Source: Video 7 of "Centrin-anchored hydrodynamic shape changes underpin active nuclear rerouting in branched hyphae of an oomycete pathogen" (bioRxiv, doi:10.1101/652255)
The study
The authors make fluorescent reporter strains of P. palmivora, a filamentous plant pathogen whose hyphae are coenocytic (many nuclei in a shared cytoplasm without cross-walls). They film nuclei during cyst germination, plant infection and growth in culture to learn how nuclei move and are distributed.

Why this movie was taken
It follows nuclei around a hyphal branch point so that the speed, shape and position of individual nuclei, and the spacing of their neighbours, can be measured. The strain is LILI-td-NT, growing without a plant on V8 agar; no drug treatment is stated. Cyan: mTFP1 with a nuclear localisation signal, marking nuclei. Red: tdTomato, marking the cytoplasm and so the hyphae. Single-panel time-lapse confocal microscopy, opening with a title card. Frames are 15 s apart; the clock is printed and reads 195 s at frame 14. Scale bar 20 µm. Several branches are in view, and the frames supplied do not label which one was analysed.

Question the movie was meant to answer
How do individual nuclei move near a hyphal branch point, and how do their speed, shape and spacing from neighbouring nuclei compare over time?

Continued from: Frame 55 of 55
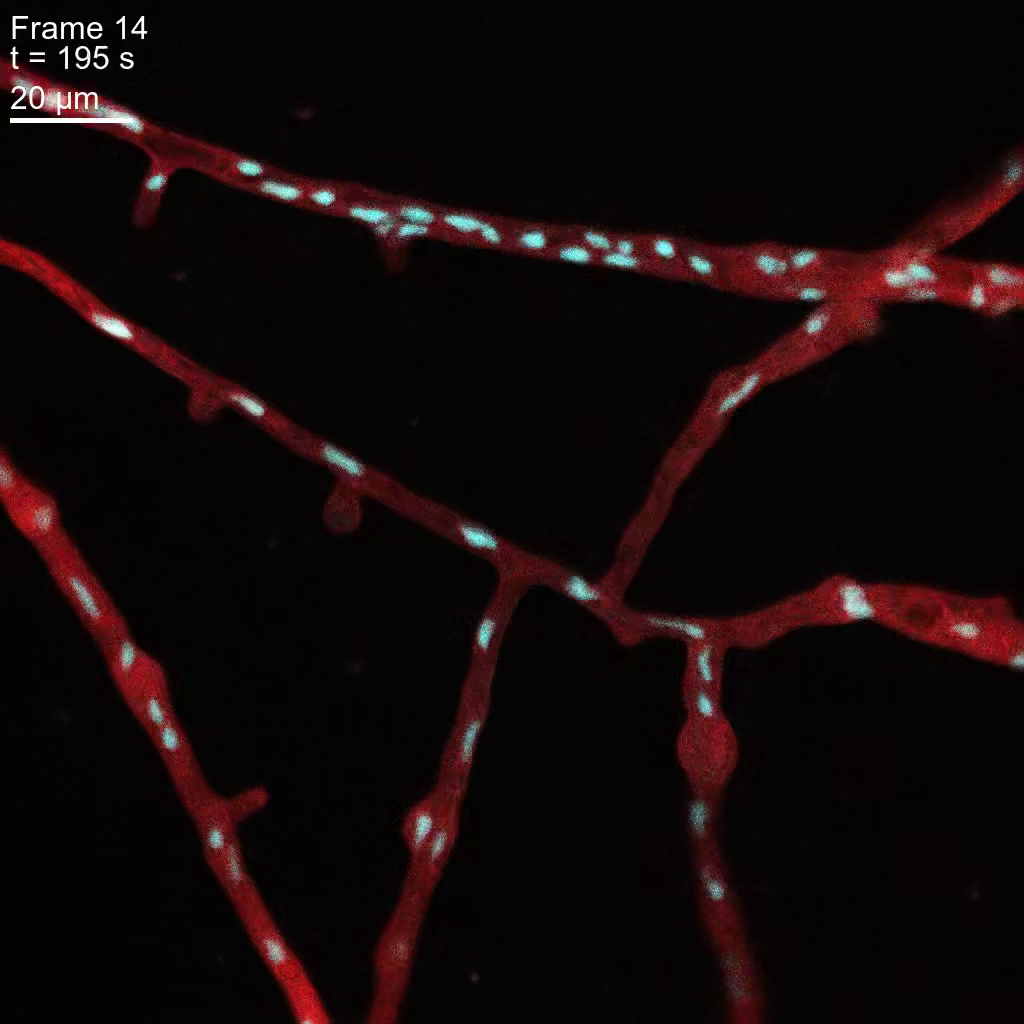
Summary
*P. palmivora* moves its nuclei through a shared cytoplasm in a common direction within each hypha, but nuclei also stop, stretch, overtake or reverse individually. Cytoplasmic flow probably supplies the common direction, while motors or local tethers probably cause the exceptions. The movie does not label either.

In the hypha feeding the junctions, nuclei usually covered 3-14 µm per 15 s, with a median near 0.5 µm/s. They moved most uniformly at 60-75 s and surged at 180-195 s. The first junction briefly held its leading nucleus (45-60 s), then passed it on. The second nucleus also went past the mouth (75-90 s) but stalled with its tail hooked into the side branch, backed up (120-150 s) and entered that branch. The third turned straight in, and the fourth went on along the main hypha (165-195 s).

Between the junctions, a threadlike nucleus led with its thin end into the connecting branch (30-120 s) and shortened from about 16 to 9-10 µm (120-195 s) as its rear caught up. The dense hypha carried most of its nuclei steadily at 5-7 µm per interval.

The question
The movie answers this partly. Nuclei near a junction move intermittently and can slow, turn, reverse or pass, so neighbours do not share one fate (frames 38-55). Speeds ranged from almost zero to about 0.9 µm/s, with brief reversals. Spacing opened and closed as speeds diverged, and a compact nucleus apparently overtook a stretched one (frames 36, 42-43, 50). Shape changed reversibly: nuclei lengthened when the front outran the rear and shortened when the rear caught up (frames 38-40, 45-50). Length did not predict the next step's speed over 58 steps, because both compact and long nuclei could be slow or fast. Identities blur where nuclei overlap, and 195 s covers too few passages for firm statistics or mechanism.

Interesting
1. Two nuclei entered branches thin end first, against the direction of their neighbours: the threadlike one (90-120 s) and, probably, the one that backed up at the first junction. Another extended upstream (165-195 s). This suggests motor pulling; I am moderately confident, since flow could divide there. In the study's companion movies, strongly elongated nuclei made up about 14-27% under mock treatment but 1-2% with the microtubule drug benomyl, so stretching probably depends on microtubules. In ascomycetes, dynein is thought to be the main motor distributing nuclei (PMC8950801). Filming a branch point with labelled microtubules and tracer particles would separate pull from flow.

2. Short outgrowths differ in nuclear occupancy. The bulb stayed empty as nuclei passed, whereas the nucleus in the first stub moved about 3 µm outward (0-45 s), paused, then crept about 5 µm back toward the main hypha (105-180 s). The empty bulb may be non-growing; this is a guess. Longer filming of tip growth with a vesicle marker would show whether growth attracts nuclei.

3. The connecting branch may join the dense hypha or merely cross it, since another branch continues beyond. I saw no clear nuclear transfer and am unsure. Three-dimensional stacks and a photoconvertible cytoplasmic marker would show whether cytoplasm is shared.

